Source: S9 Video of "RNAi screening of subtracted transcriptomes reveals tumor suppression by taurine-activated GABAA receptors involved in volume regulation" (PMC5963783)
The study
The authors screen for genes that stop mouse embryonic fibroblasts (MEFs) from proliferating without anchorage, and test in live cells what taurine and drugs acting on GABA-A receptors do to MEFs of different genotypes.

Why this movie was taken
It is one of a set comparing treatments and genotypes. The cells are DKO RASV12 MEFs (lacking pRb and p107, expressing oncogenic RAS V12) that had been cultured without anchorage in methylcellulose and then isolated from it. They are treated with muscimol, a specific GABA-A receptor agonist (100 µM in a figure legend for this type of assay; the methods print 100 mM). Green is calcein-AM, a dye filling the cytosol of live cells. By the general methods, cells sit on poly-D-lysine-coated glass, are continuously perfused with isosmotic saline, and are imaged by time-lapse fluorescence every 25 s. Single panel, 120 frames, some repeated. No clock or scale bar is seen in the frames supplied, and when muscimol arrives is not stated.

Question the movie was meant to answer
Do these cells change in shape or in dye distribution during muscimol treatment, and if so, how, where and when?

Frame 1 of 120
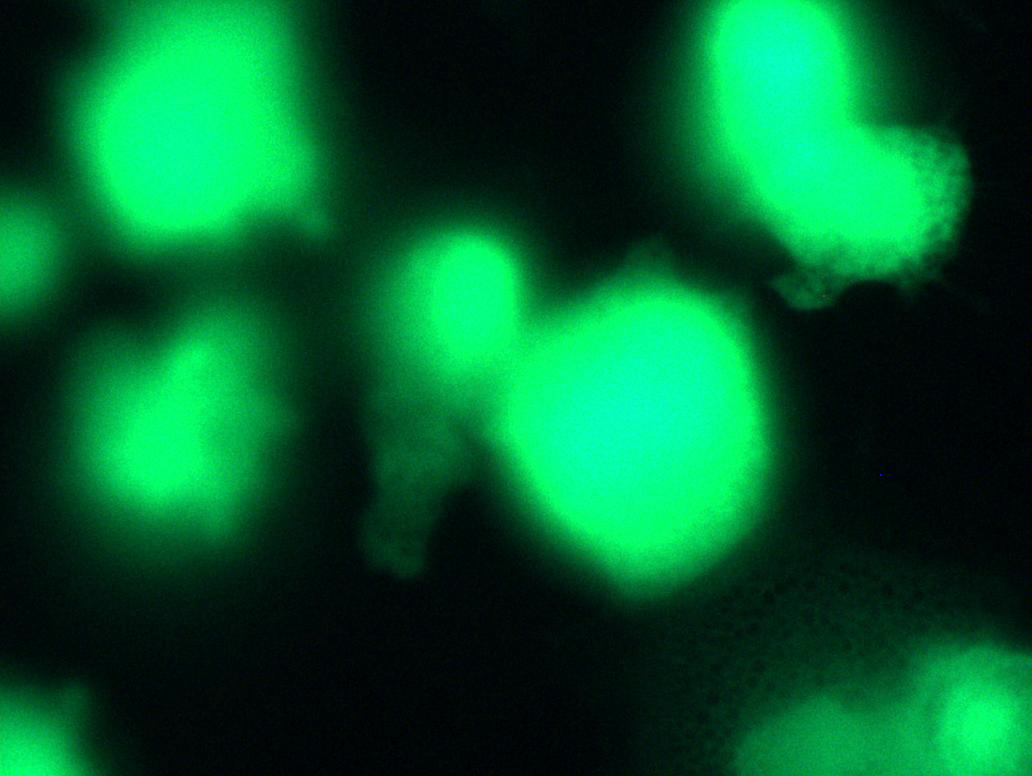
These fibroblasts are alive and intact: each has cleaved calcein-AM with its own esterases and kept the product behind a sealed plasma membrane, so the dye reports both cytosolic volume and membrane integrity. Without pRb and p107 they lack much of the brake on cell-cycle entry, while RAS V12 drives growth signalling, and this population had been living in methylcellulose without anchorage.

Muscimol opens GABA-A receptors, which are ligand-gated chloride channels. Chloride would leave or enter according to its gradient and the membrane potential. In other cells, net salt movement draws water with it and can change volume, but the direction here cannot be assumed.

Most cells are still thick and rounded, probably because they have only recently regained a substrate. Attachment is uneven: the small central cell extends a thin, dim process, the bent cell has a ruffled, lacy margin, and a neighbour has spread into a very thin sheet dotted with dye-free spots, possibly vesicles or gaps in the sheet. The dense cell bodies are near saturation and out of focus, so thin margins will reveal changes best. Whether muscimol has already arrived is unknown, so this is a starting state rather than a proven untreated baseline.

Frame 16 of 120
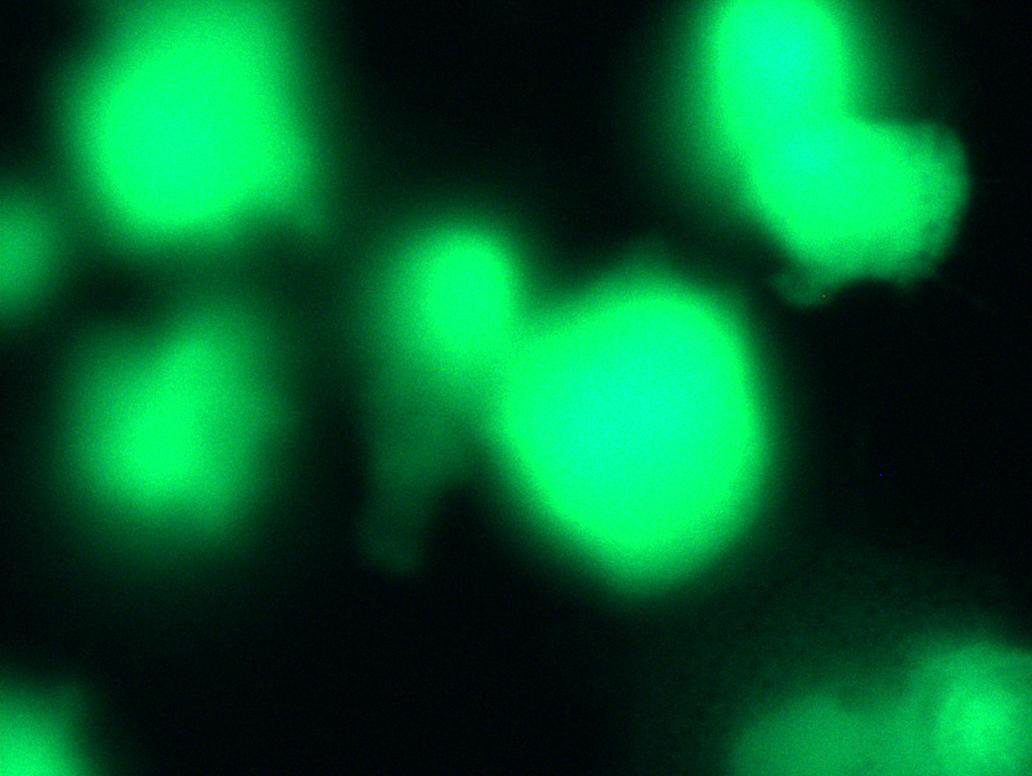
The cells keep their membranes sealed and their volume roughly steady: the bodies hold their outlines and stay full of calcein, with no clear bleb, rupture, swelling or shrinkage. The first half of this interval repeats one image, so steadiness is shown over only about three minutes of new images, and slight volume changes could still go unseen in the thick, saturated bodies.

The likeliest local change is in the bent cell, whose ruffled margin gradually fills with dye while its outer limit barely moves. Cytoplasm is probably moving into the thin lamella and thickening it, as actin ruffles remodel or the cell body shifts toward an attached edge. Focus softens across the whole field, which would also smooth the lacy texture, so the thickening is tentative. The same softening probably explains why the spread neighbour's dye-free spots fade; they need not have closed.

The small central cell keeps its process at about the same length, showing no retraction. Nothing here is a shared, abrupt response attributable to muscimol, whether because it has not arrived or because these cells respond weakly or slowly.

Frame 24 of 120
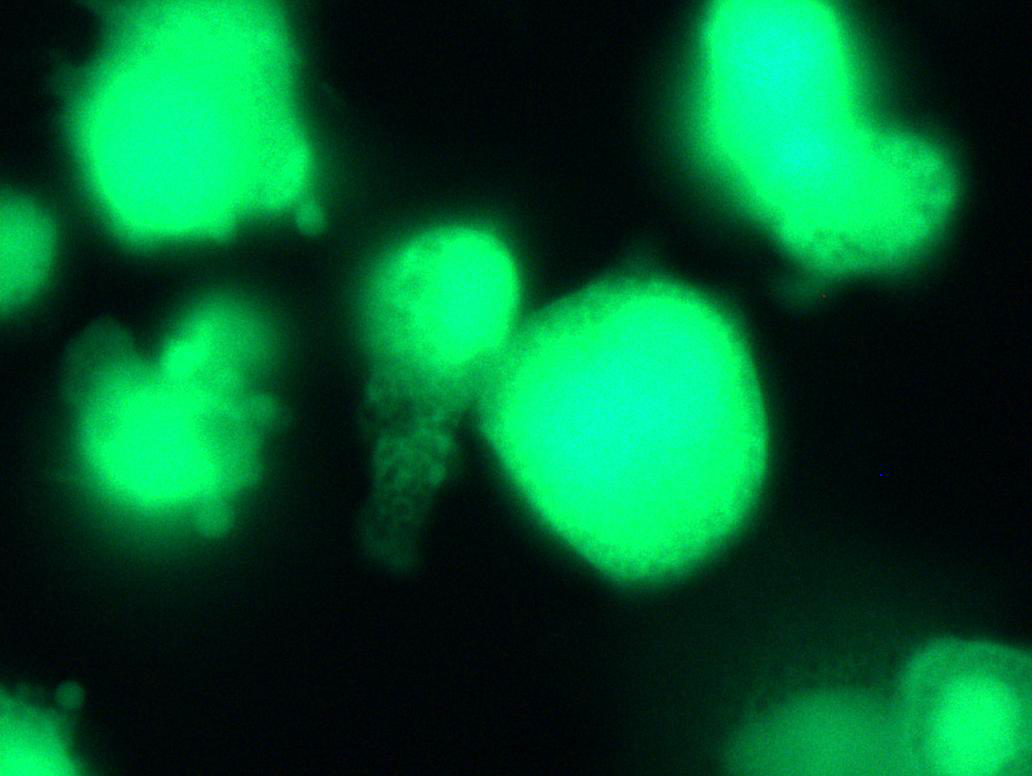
Several of these fibroblasts carry blebs, although nothing here shows them forming: most of this interval repeats one image, and everything new appears in a single jump of focus. The cell left of the small central cell bears several rounded lobes, one large and dim, and its upper neighbour has a small bud at one corner. In other poorly attached cells, actomyosin contraction pushes cytoplasm out where membrane lifts from the cortex; chloride and water entry could add pressure, but nothing here shows that. The lobes hold calcein, so their membranes remain sealed.

Faint shoulders already lay at some of these sites, so my earlier "no clear bleb" was too confident.

The central cell's process keeps its length but resolves into a mesh of dye-free spots, probably vesicles or vacuoles, or holes in a thin sheet. The bent cell's margin is lacy again, which weakens the proposed thickening. Its lobe looks slightly drawn in, but a plane at a different height would do the same, so this is not evidence of retraction. The large cell keeps its general form, and its apparent widening comes in the same jump. No volume change or muscimol response is evident.

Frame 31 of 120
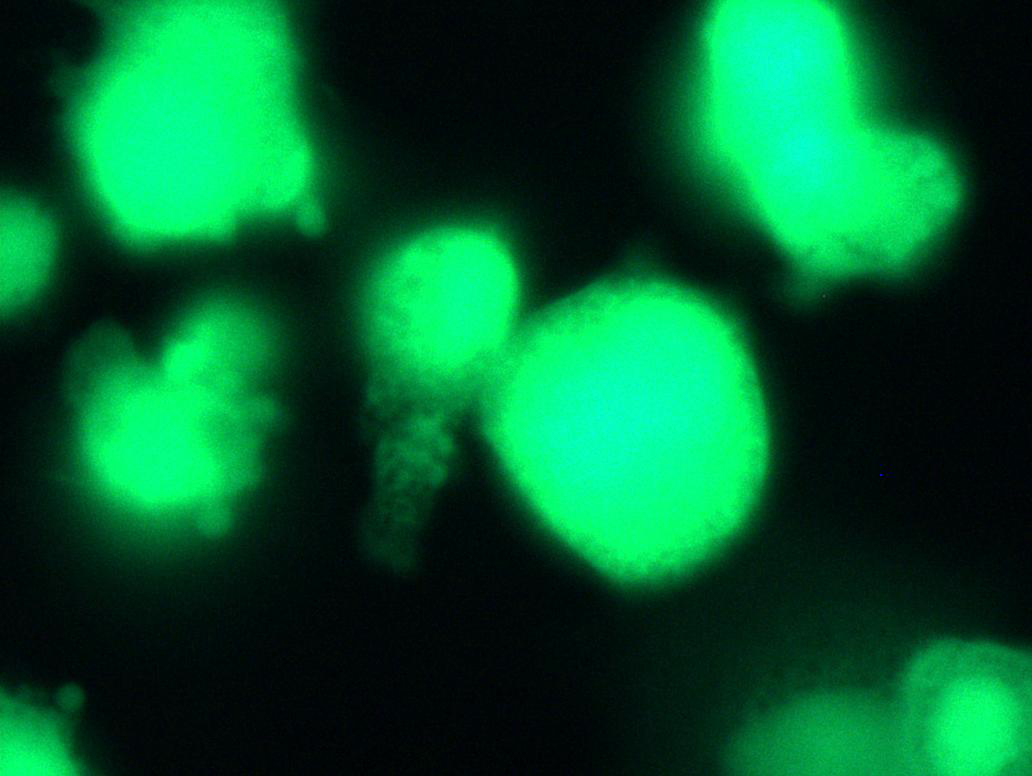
The bent cell remodels its lobe while the rest of the field stays nearly still. The lobe's lacy underside and tip gradually fill with calcein, and its lower outer edge rounds out and advances slightly. This lamella is probably ruffling, with actin-driven edge movement and cytoplasmic flow thickening thin areas. Focus shifts little elsewhere, so the filling is more convincing than it was earlier, though a slight tilt or rise of the lobe could still contribute.

The blebs on the left-hand cell and its upper neighbour persist with little change for about three minutes. In other cells a cycle of bleb growth and retraction typically takes about a minute (PMC4632591), ending as actin and myosin reassemble beneath the membrane; these lobes look more stable. The small central cell rearranges its mesh slightly without shortening its process.

The large cell shows no clear swelling or shrinkage, so this local motion is not evidence of a shared muscimol response.

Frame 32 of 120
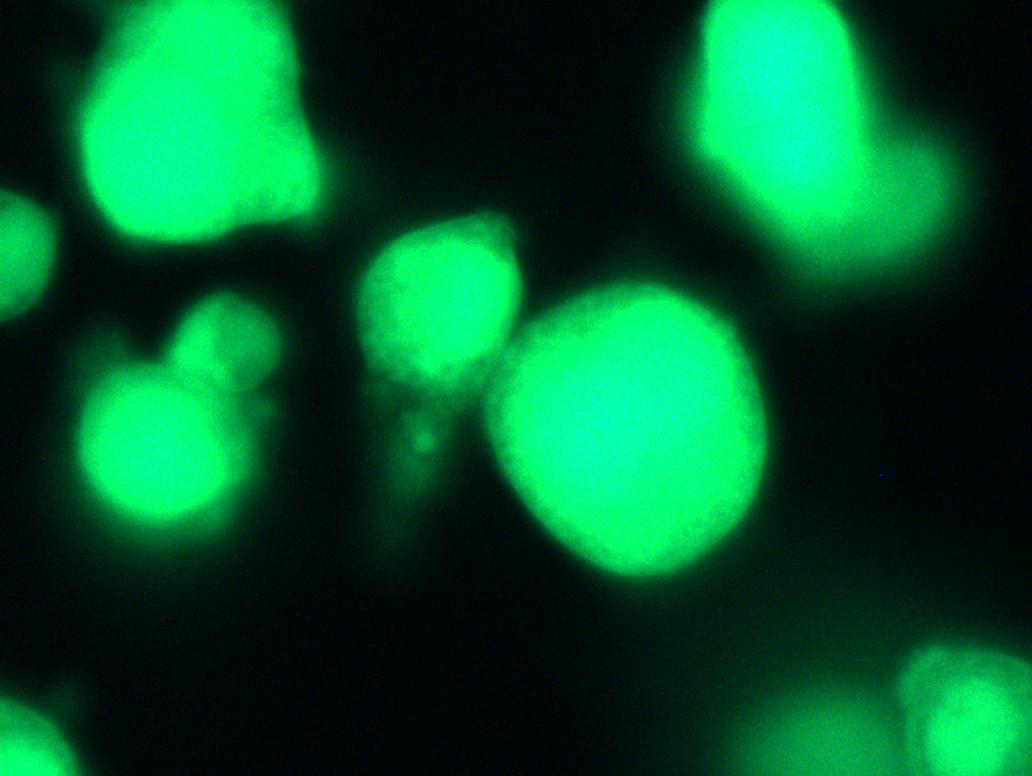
The fibroblasts probably did not change shape together here. The focal plane jumped within one frame, most likely upward, and now cuts through a different level of the same cells. The bent cell's lacy lobe and the central cell's meshed process blur, as expected of thin parts lying near the glass, while rounded bodies higher up sharpen. The lobe's dimming is therefore not evidence of dye loss or retraction, and the fading small buds on other cells need not have been resorbed.

At this level, the left-hand cell carries a smooth, calcein-filled sphere, either a large, stable bleb or a small rounded cell pressed against it. The central cell shows a dimmer shell and a small cap around its dense body, probably thinner peripheral cytoplasm or a shallow bleb.

The large cell keeps nearly the same width, so no swelling or shrinkage attributable to muscimol is evident. My earlier account of the lobe filling and emptying needs more caution, because focus strongly affects its texture.

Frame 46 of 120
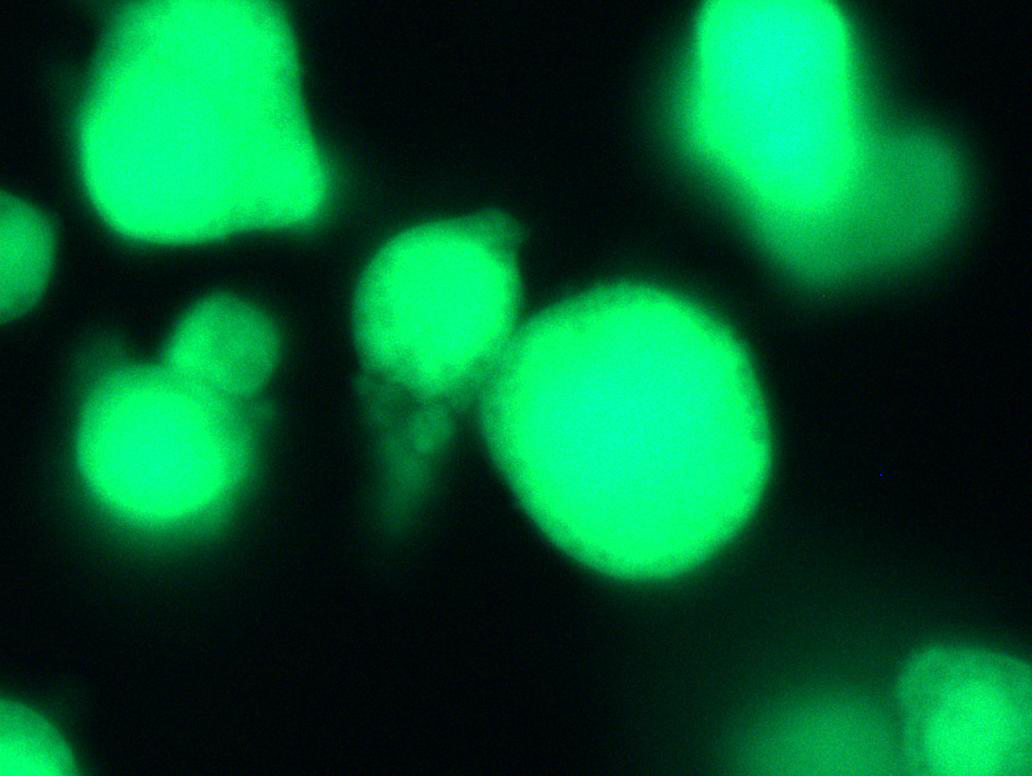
The bent cell's lobe slowly loses about a fifth of its calcein signal while its outer edge rounds and moves outward a little. The left-hand lobe, the cell at the left edge and the lower-right cell lose only about 1–3% over the same time, so bleaching or a shared focus drift does not account for it. Water entering the lobe and diluting its dye would fit, as would a membrane beginning to leak, though the lobe is out of focus and its size is uncertain. The adjoining dense body hardly dims and draws back slightly, leaving a more concave flank, perhaps because the body contracts or rolls.

The other fibroblasts stay sealed and largely hold their shape. The large cell's outline widens gradually by about 2% and its rim becomes finely scalloped, perhaps showing small membrane folds or microvilli. Slight swelling could explain the widening, but so could a focal plane drifting toward a wider level of this rounded cell; the central cell's mesh regains detail over the same period, which favours drift. The central cell's cap persists, more like a stable protrusion than a cycling bleb.

No cell changes abruptly, and a muscimol response remains unproven.

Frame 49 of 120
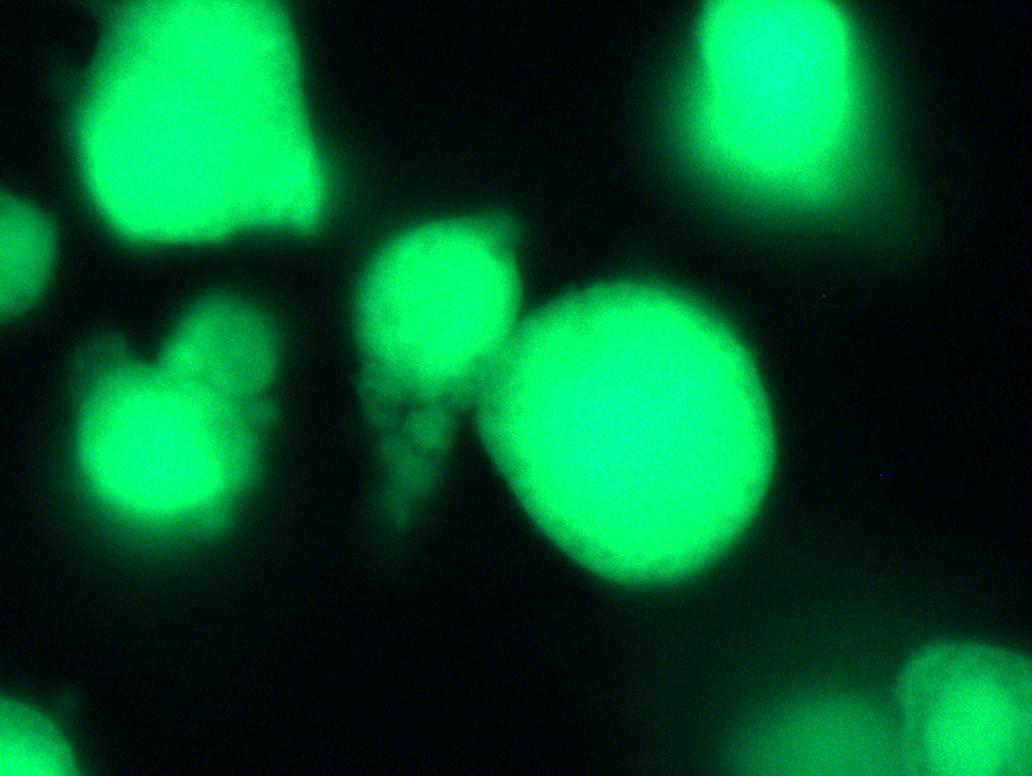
The lobe of the bent cell abruptly loses its calcein at the start of this interval. It goes from filled to a faint haze within one frame step, while its neighbours keep their outlines and brightness, so a focus jump cannot explain it. Membrane rupture is the likeliest cause, since small, soluble calcein would escape and be washed away by the perfusion. The residual haze could be an emptied ghost or glare from the bright body; detachment of the whole lobe remains possible.

The dense body stays bright, so it was sealed off from the lobe. My "bent cell" was therefore probably two overlapping cells, or a body and a pinched-off fragment. The lobe had been dimming and rounding slowly beforehand, which fits dilution by water or early leakage before lysis, but no sudden expansion precedes the loss.

Muscimol-driven chloride and water entry could rupture a cell, as could fragility or light damage; one loss cannot distinguish them. The sharper mesh and buds elsewhere at the end of the interval reflect refocusing.

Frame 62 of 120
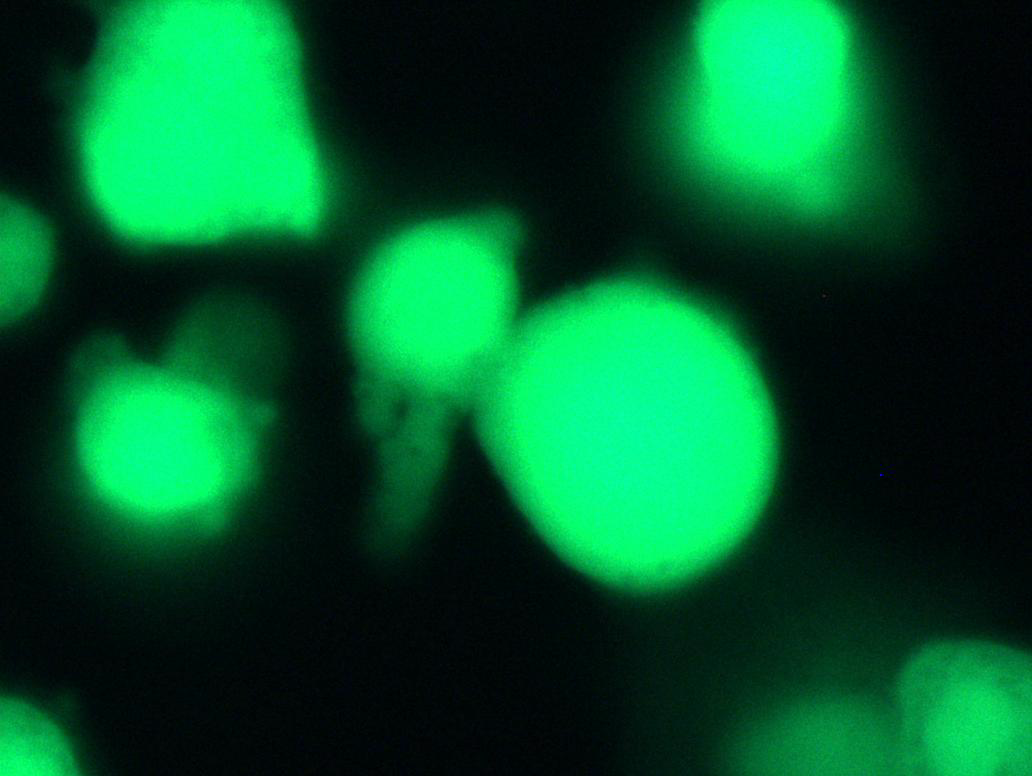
The round lobe on the left-hand cell is losing calcein while swelling slightly. It loses about half its signal steadily across the interval, whereas the earlier lobe emptied in one step, so its membrane is probably leaking slowly rather than bursting. Water entry would dilute the dye, but such a small expansion should not account for this much dimming. The adjoining body keeps its dye, suggesting a narrow or closed neck, or a separate small cell. My "stable bleb" reading no longer holds.

The central cell's process changes from a mesh into a smoother, slightly broader strip as most dye-free spots fill in, and its cap brightens and enlarges a little. Cytoplasm has probably swollen or flowed into it. The large cell also widens by only about 1–2% and its scalloped rim smooths, as membrane folds would if they opened during swelling.

Focus softens slowly over the same period and could produce part of that smoothing and widening. The combined changes make modest swelling in several cells plausible, and it would fit muscimol-driven chloride and water entry without proving it.

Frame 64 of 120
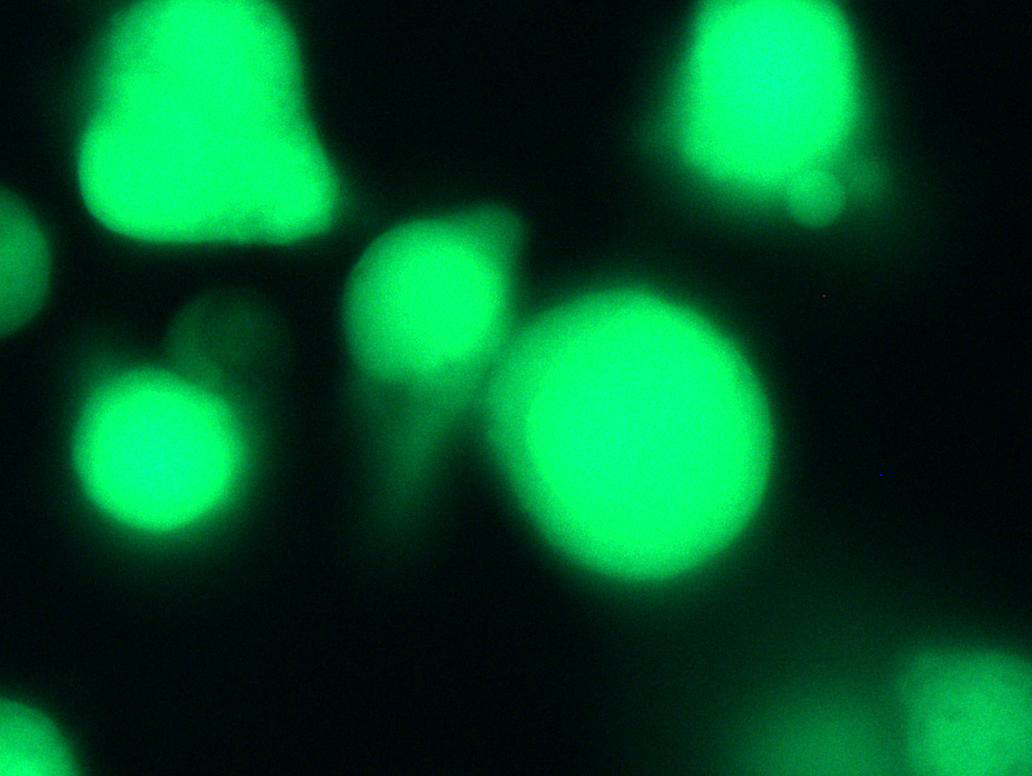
The fibroblasts show no proven shape change here: focus jumps through higher levels of these tall, rounded cells and comes partly back. The large cell seems to shrink and then widen again, while the central cell's process blurs out and faintly returns, all within two frames and without any cell losing its calcein.

The higher planes expose small spherical blebs around the bright body that survived the lobe's loss. They lie at different heights and hold dim calcein, so their membranes are probably sealed. They could be signs of a weakened cortex or membrane left from the lysed lobe, but they may have been there, unseen, before this interval.

The left-hand cell's round lobe stays faint even as its outline comes back, which favours real dye loss, while its adjoining body remains bright.

Because focus alone changes the large cell's width by more than the few percent I called swelling, the case for modest swelling and a muscimol response is weaker.

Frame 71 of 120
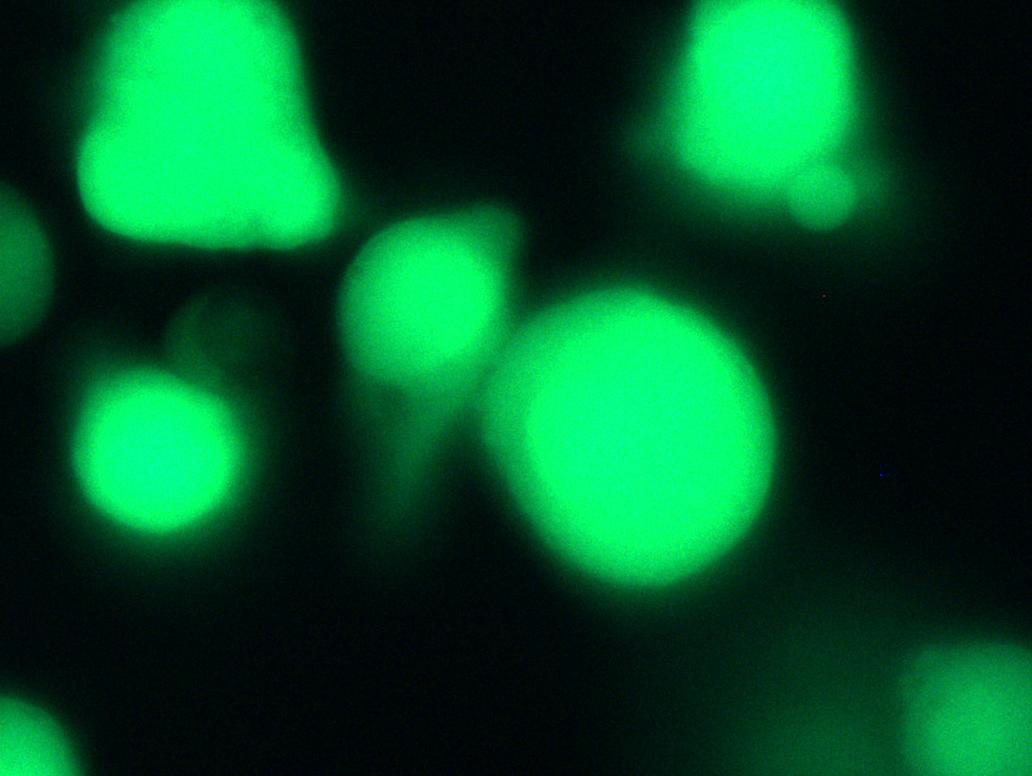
Some of these fibroblasts probably swell slowly while two others lose calcein. The out-of-focus cell beside the spread neighbour loses more than a third of its signal, steadily and with no jump of focus, and the cell at the left edge loses about a fifth. The left-hand body dims by only about 1%, so bleaching is too small to explain either loss; slow leakage fits best, with dilution by water possible.

The clearest swelling is the bleb on the body that survived the earlier lobe loss: it widens gradually by roughly 15% with a fairly crisp edge and no obvious dimming. Water entry alone would dilute its dye, so cytoplasm is probably flowing in through an open neck as pressure pushes on weakly anchored membrane, though a plane nearer its equator could add some apparent width.

The large cell, the central cell and the upper-left cell also edge outward by a few percent or less, gradually and without the jumps that undermined my earlier swelling reading. This modestly restores that case, but slow focus drift remains possible. Chloride and water entry through muscimol-opened receptors would fit; so would nonspecific swelling.

The left-hand cell's round lobe fades further without collapsing, consistent with continued leakage from a membrane shell.

